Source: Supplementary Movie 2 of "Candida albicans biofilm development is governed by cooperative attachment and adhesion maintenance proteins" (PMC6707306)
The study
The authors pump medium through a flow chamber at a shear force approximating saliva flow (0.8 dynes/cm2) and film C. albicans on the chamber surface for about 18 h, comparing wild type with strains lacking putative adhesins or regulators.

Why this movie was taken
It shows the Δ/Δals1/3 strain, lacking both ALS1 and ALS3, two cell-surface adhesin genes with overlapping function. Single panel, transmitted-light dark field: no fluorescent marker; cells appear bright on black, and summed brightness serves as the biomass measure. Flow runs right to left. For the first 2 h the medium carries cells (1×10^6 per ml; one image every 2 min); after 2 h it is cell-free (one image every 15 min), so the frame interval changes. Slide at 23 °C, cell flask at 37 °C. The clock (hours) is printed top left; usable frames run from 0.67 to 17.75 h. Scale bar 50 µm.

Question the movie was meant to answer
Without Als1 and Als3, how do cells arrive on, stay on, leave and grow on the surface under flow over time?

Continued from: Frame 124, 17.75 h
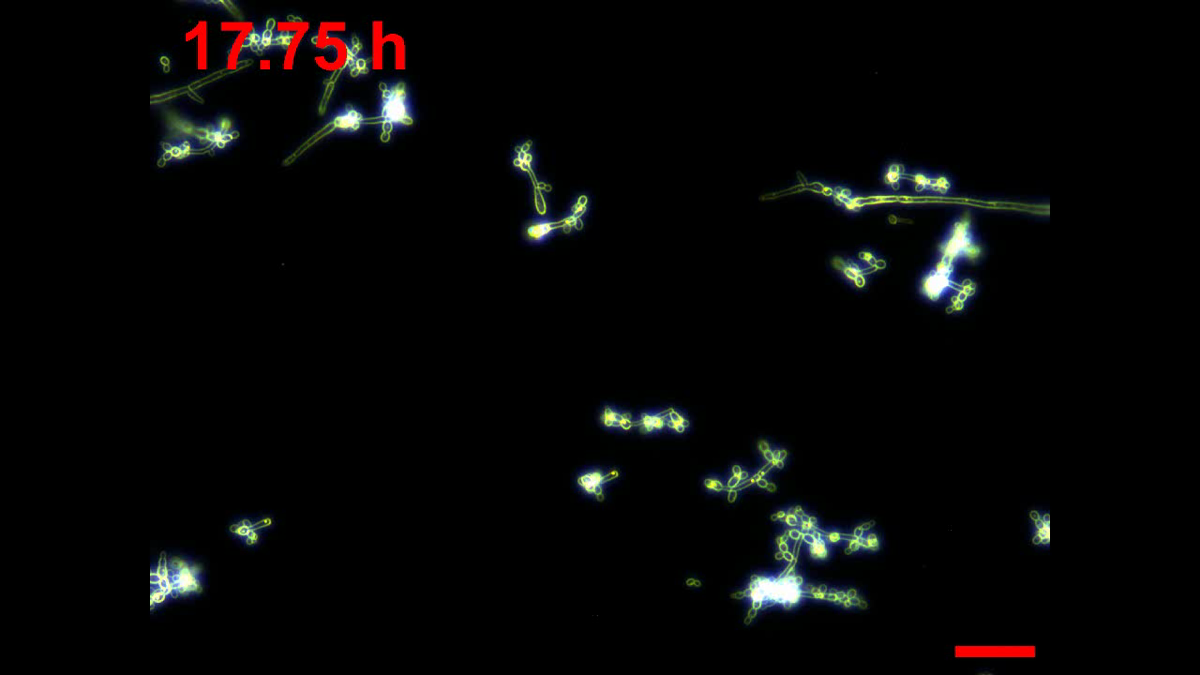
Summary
Δ/Δals1/3 yeast and germ-tube-bearing cells settle from flow, and each founder then grows while drag tests its hold on the surface and its daughters' hold on it. Occupied sites rise from about eight at 0.67 h to about 45 by 2 h, then fall to 38 by 5.00 h, once supply ends. Founders first extend septate tubes, then from about 4.5 h bud oval daughters along them, building tufts. Budding and shedding then compete. Near-synchronous losses strip oval progeny: nearly a third of the covered area at 9.75 h and about 15–23% at 13.50, 14.75, 15.50 and 16.50 h, with smaller ones at 11.25 and 11.75 h. Founding yeasts and primary filaments often stay, but whole colonies also leave, including large branched ones by 12.75 and 15.50 h. Clumps and fragments are caught at about 10.50, 11.25, 14.00 and 16.25 h, each lost within the hour; a few loose yeasts resettle and bud, not always lastingly. Some tips keep elongating, so growth itself persists. By 17.75 h, roughly half the 5.00 h sites remain, as scattered tufts that never merge into a continuous biofilm.

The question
Arrival without Als1 and Als3 is clear (0.67–1.97 h), as is sustained growth by tubes and buds (5.00, 11.00, 17.75 h). Staying is possible but unreliable: some founders hold for over 15 h, while others leave at any size. Leaving occurs mainly by loss of daughters, and also by whole colonies (9.75, 12.75, 14.75–15.50, 16.50 h). Cohesion and durable recruitment appear to be the weak steps. The paper's wild-type movie supports this: it holds about forty sites at 0.67 h, gathers multicell clumps by 2 h, and after early losses its colonies grow and merge to about four times the mutant's final area. The mutant is not always behind, however; at 7.75 h it covers more area than wild type. The wild type also buds with few tubes, and in earlier work in this flow system wild-type hyphal cells at 37 °C detached about five times as readily as yeast at room temperature (PMC5715965). Cell form may therefore contribute, although the filamentous Δhog1 movie covers its field and sheds little. One field per strain, no complemented strain and no flow record leave the share due to Als loss open.

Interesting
First, oval daughters detach while elongated filaments often survive. Septum breakdown may set the fracture points, with Als proteins normally holding separated daughters. I am moderately confident of the pattern, less of the cause. Staining septal chitin, and filming a complemented strain at high frame rate, would show whether breaks fall at digested septa and whether Als keeps daughters in place.

Second, losses cluster in shared short windows, even a single 2 min interval at 1.80–1.83 h. The wild-type movie also drops by over a quarter in single 15 min intervals (6.50, 7.25 h), so the trigger need not be the mutation; what differs is that wild type stops losing ground after about 9 h. Brief flow surges seem likelier than coordinated release, but neither is shown. Logging pressure while imaging every few seconds, then applying controlled shear steps, would separate them.

Third, neighbouring founders follow different programmes: one filament lengthens from about 55 µm at 11.00 h to over 110 µm at 15.00 h while nearby tufts mainly bud. I am confident of the difference; persistent hyphal signalling in individual cells is a guess. A hyphal reporter such as HWP1 promoter–GFP, with tracking and 23 versus 37 °C slides, could test it and whether such cells hold better.

